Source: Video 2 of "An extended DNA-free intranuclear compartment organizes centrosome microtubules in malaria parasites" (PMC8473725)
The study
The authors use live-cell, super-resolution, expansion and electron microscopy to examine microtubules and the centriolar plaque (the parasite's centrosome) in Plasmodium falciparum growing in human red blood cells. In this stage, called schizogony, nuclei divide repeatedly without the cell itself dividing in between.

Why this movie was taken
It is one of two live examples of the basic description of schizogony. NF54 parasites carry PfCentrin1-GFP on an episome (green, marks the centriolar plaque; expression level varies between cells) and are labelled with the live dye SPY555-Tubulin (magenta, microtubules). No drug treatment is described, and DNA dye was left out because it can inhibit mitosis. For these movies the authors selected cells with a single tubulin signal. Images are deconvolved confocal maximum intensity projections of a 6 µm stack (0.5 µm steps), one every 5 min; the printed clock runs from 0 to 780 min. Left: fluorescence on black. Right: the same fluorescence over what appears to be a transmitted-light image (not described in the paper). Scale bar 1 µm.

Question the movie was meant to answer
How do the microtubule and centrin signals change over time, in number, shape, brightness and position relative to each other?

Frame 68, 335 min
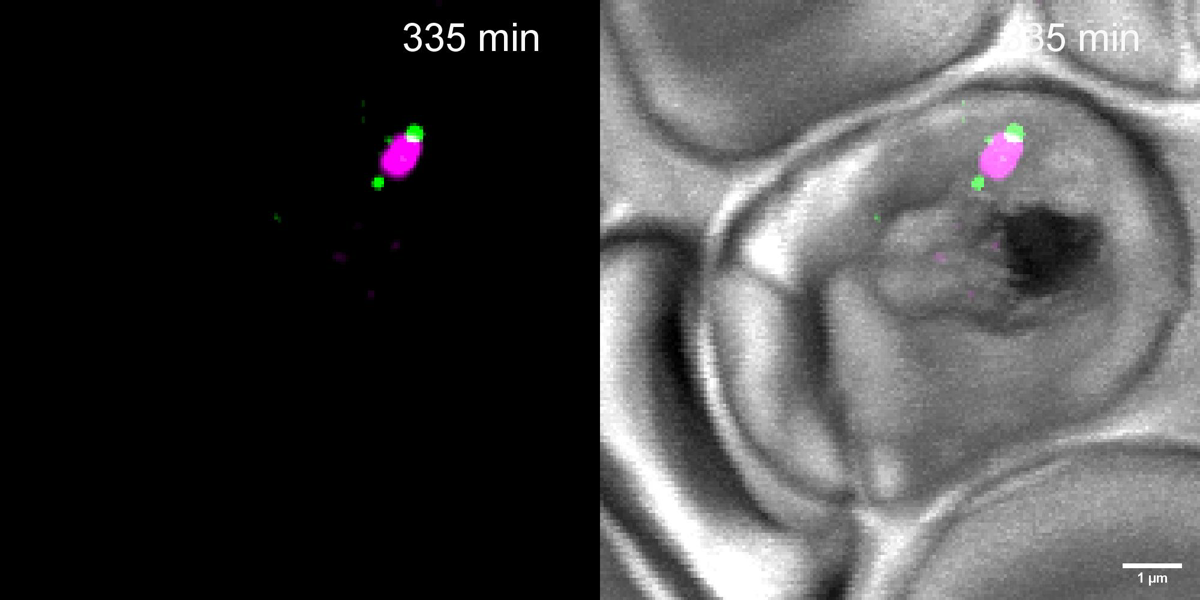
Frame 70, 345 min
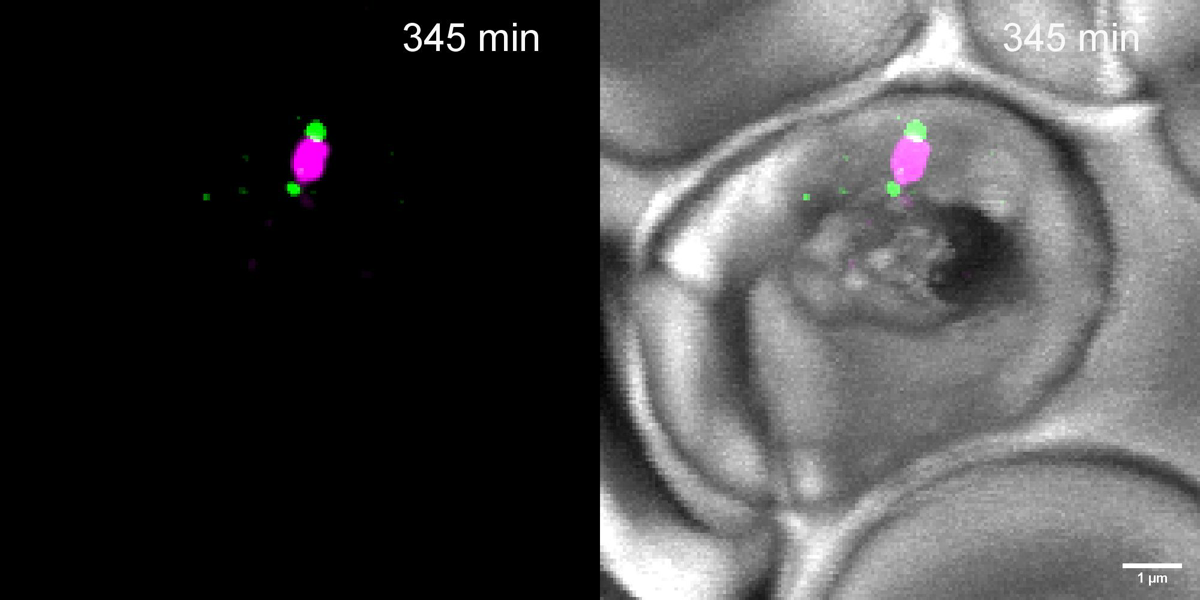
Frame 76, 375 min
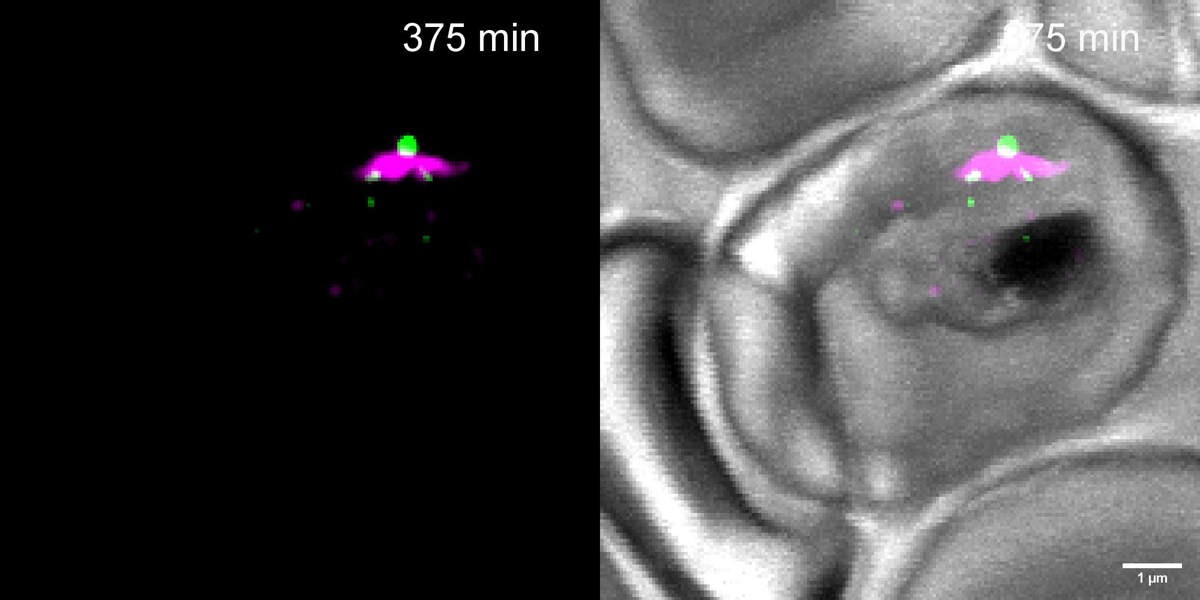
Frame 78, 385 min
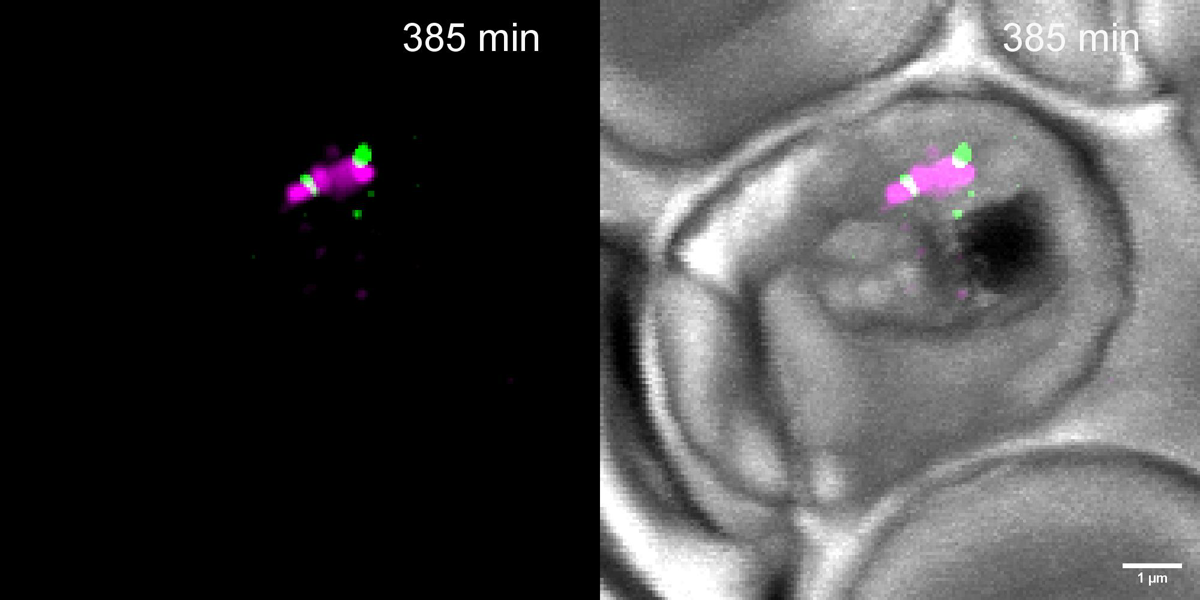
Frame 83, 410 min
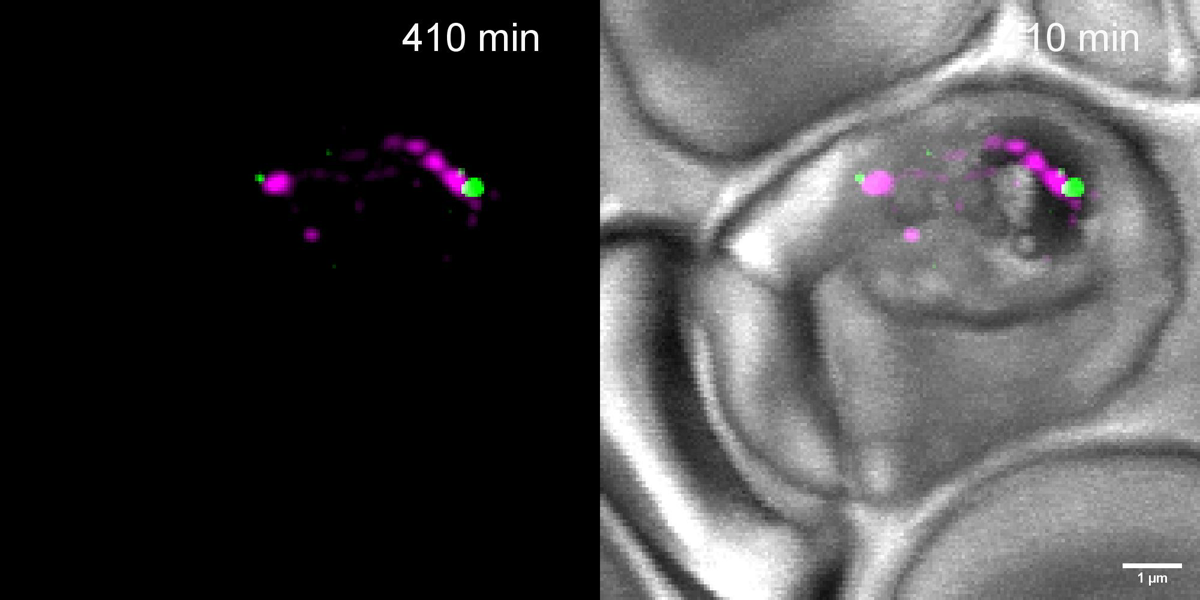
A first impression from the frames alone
The first spindle's microtubules extend across the pole axis and draw back before the poles separate. Seen: at 365-375 min the microtubule body turns steeply across the line joining the centrin foci and lengthens to nearly 2 µm with tapering ends. The main centrin focus sits mid-side at 375 min. The body is just over 1 µm at 380 min, and the foci separate only from 395 min. Inference: outer microtubules may grow along the nuclear envelope, the spindle may realign, or this may be a failed elongation followed by a successful one. A reversible step just before anaphase in an untreated cell is not explained by the background. Tilt and poorly detected poles could contribute.

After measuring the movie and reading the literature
Spindle microtubules spread sideways before the poles part
In one malaria parasite, the first spindle's compact microtubule body spread obliquely past its two pole markers about 25 minutes before the markers clearly moved apart, then changed length several times; fixed-cell work already shows that such dividing nuclei contain many microtubules that do not run from pole to pole.

The needed test, pole positions in three dimensions, cannot be run: only projections exist, and the other live cell was unavailable. What follows is 1 of 1 first division.

Before each nuclear division the malaria parasite packs its nuclear microtubules into a compact spindle, marked at either side by centrin. The spindle then stretches and the centrin foci move apart. Do the microtubules first extend across the pole axis and draw back?

The extension is in the pixels. The tubulin body is under 1 µm long and near the line of foci at 335-355 min. It lies 55-70° off that line at 365 min and about 40° off at 370-380, reaching 1.55 and 1.90 µm at 370 and 375. The foci stay 0.7-1.1 µm apart until 395 min and are 2.35 µm apart at 400. At 375 the main focus sits mid-side and none shows at the tips. Thresholds and focus do not remove this.

The draw-back is weaker: length falls at 380, rises at 385, falls at 390 and rises again. The frame-wide tubulin signal stays raised from 370 min, but the main body's returns to its earlier range at 390. This could be a fluctuating start to elongation or partly a change of tilt.

Later spindles support it only weakly. None of 4 repeats the bright extension. Two show weaker splay, at 550 and 700 min; one shows essentially none; one is untestable. At 700 min the arms are separate from the neighbouring spindle but dim.

I favour an opening of the compact spindle at the start of elongation, with branches that do not join the poles lengthening first (inference, about 0.5). Which microtubules grew, and why, is untested. The main rival is tilt or missed poles (about 0.35). Simple rotation does not explain body and foci diverging, but stacks are needed. Failed elongation is less likely (about 0.1), since the foci did not part and return.

The source paper times the compact and extended stages; the figures and passages examined skip the transition. The nearest work, by expansion microscopy, shows about eleven non-interpolar branches per extended spindle against one or so joining the poles; another shows hemispindle-like branches beside them. A live study saw protruding branches and repeated extension attempts after knock-down.

The components are known. Only the timing in this one cell may be new.

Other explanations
1. Tilt, pole misidentification or missed poles (about 0.35). FOR: maximum projection with 0.5 µm z steps; body and foci change direction every frame; three or four foci near the body at 375 and 385 min; a body turned into z would look short at 380 and 390, and turning into the plane at 370 could raise projected signal; main-body signal falls with length at 390; episomal centrin is variable. AGAINST: no foci at the tips at 375; body and foci diverge between frames, which rigid rotation of a spindle with poles at its ends cannot give.

2. Failed elongation then a successful one (about 0.1). FOR: repeated lengthening and shortening; main-body signal back in range at 390; PMC10180636 defines failure in knock-down as 'multiple extension attempts' without severing. AGAINST: projected pole distance did not rise and fall, staying 0.69-1.12 µm. Its controls completed division in 95% of cells, which does not say how often they made interim attempts.

3. Focus, drift, saturation (about 0.05). Transmitted-light sharpness is ordinary at 370-380 min (6.0-6.1; softest 4.28 at 360); drift cannot change relative angle; shape persists at higher thresholds.

4. Microtubules outside the nucleus (unlikely). The source detected no astral or extranuclear microtubules in schizonts; not tested in this cell.

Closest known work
Nearest: PMC10727503 (opened; U-ExM atlas, eLife 2023). Same: interpolar spindles carry on average 11.2 non-interpolar and 1.3 interpolar branches, interpolar length about 1-5 µm. Differs: fixed, poles already apart. Left as new: only the order in time, in one cell.
PMC8620465 (opened; U-ExM 2021): hemispindle-like branches coexist with interpolar spindles. Differs: fixed.
PMC10180636 (opened; PfSlp 2023): SPY555-tubulin live imaging, protruding branches in spindles, repeated extension attempts. Differs: reported as a knock-down defect; passages read give no pre-extension shape in controls; its movies could not be opened.
PMC11237077 (opened in passages): outer centriolar plaques migrate apart and an extended spindle follows chromatid separation. Differs: fixed U-ExM.
PMC10470535 (opened in passages): live hemispindle to early spindle, not the elongation step.
PMC7591757 (opened in passages): P. berghei kinesin-5 focus elongates and splits; no lateral extension found.
PMC11423587 (opened in passages): no such live transition found.

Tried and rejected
Tip centrin: none at the tips at 375 min, green gain x3. Display bloom: four thresholds keep the elongation, three keep the angle. Focus loss: sharpness normal at 370-380 min. Merging of neighbours at 700 min: separate objects, but the same test showed the arms are dim. Single reversible extension: rejected, length alternates. Lasting rise in signal: kept only for the frame-wide sum, not for the main body. Repeat in every division: not supported. Repeat in fixed movies: hemispindle and compact spindle only. Searches returned no paper describing this transition live.

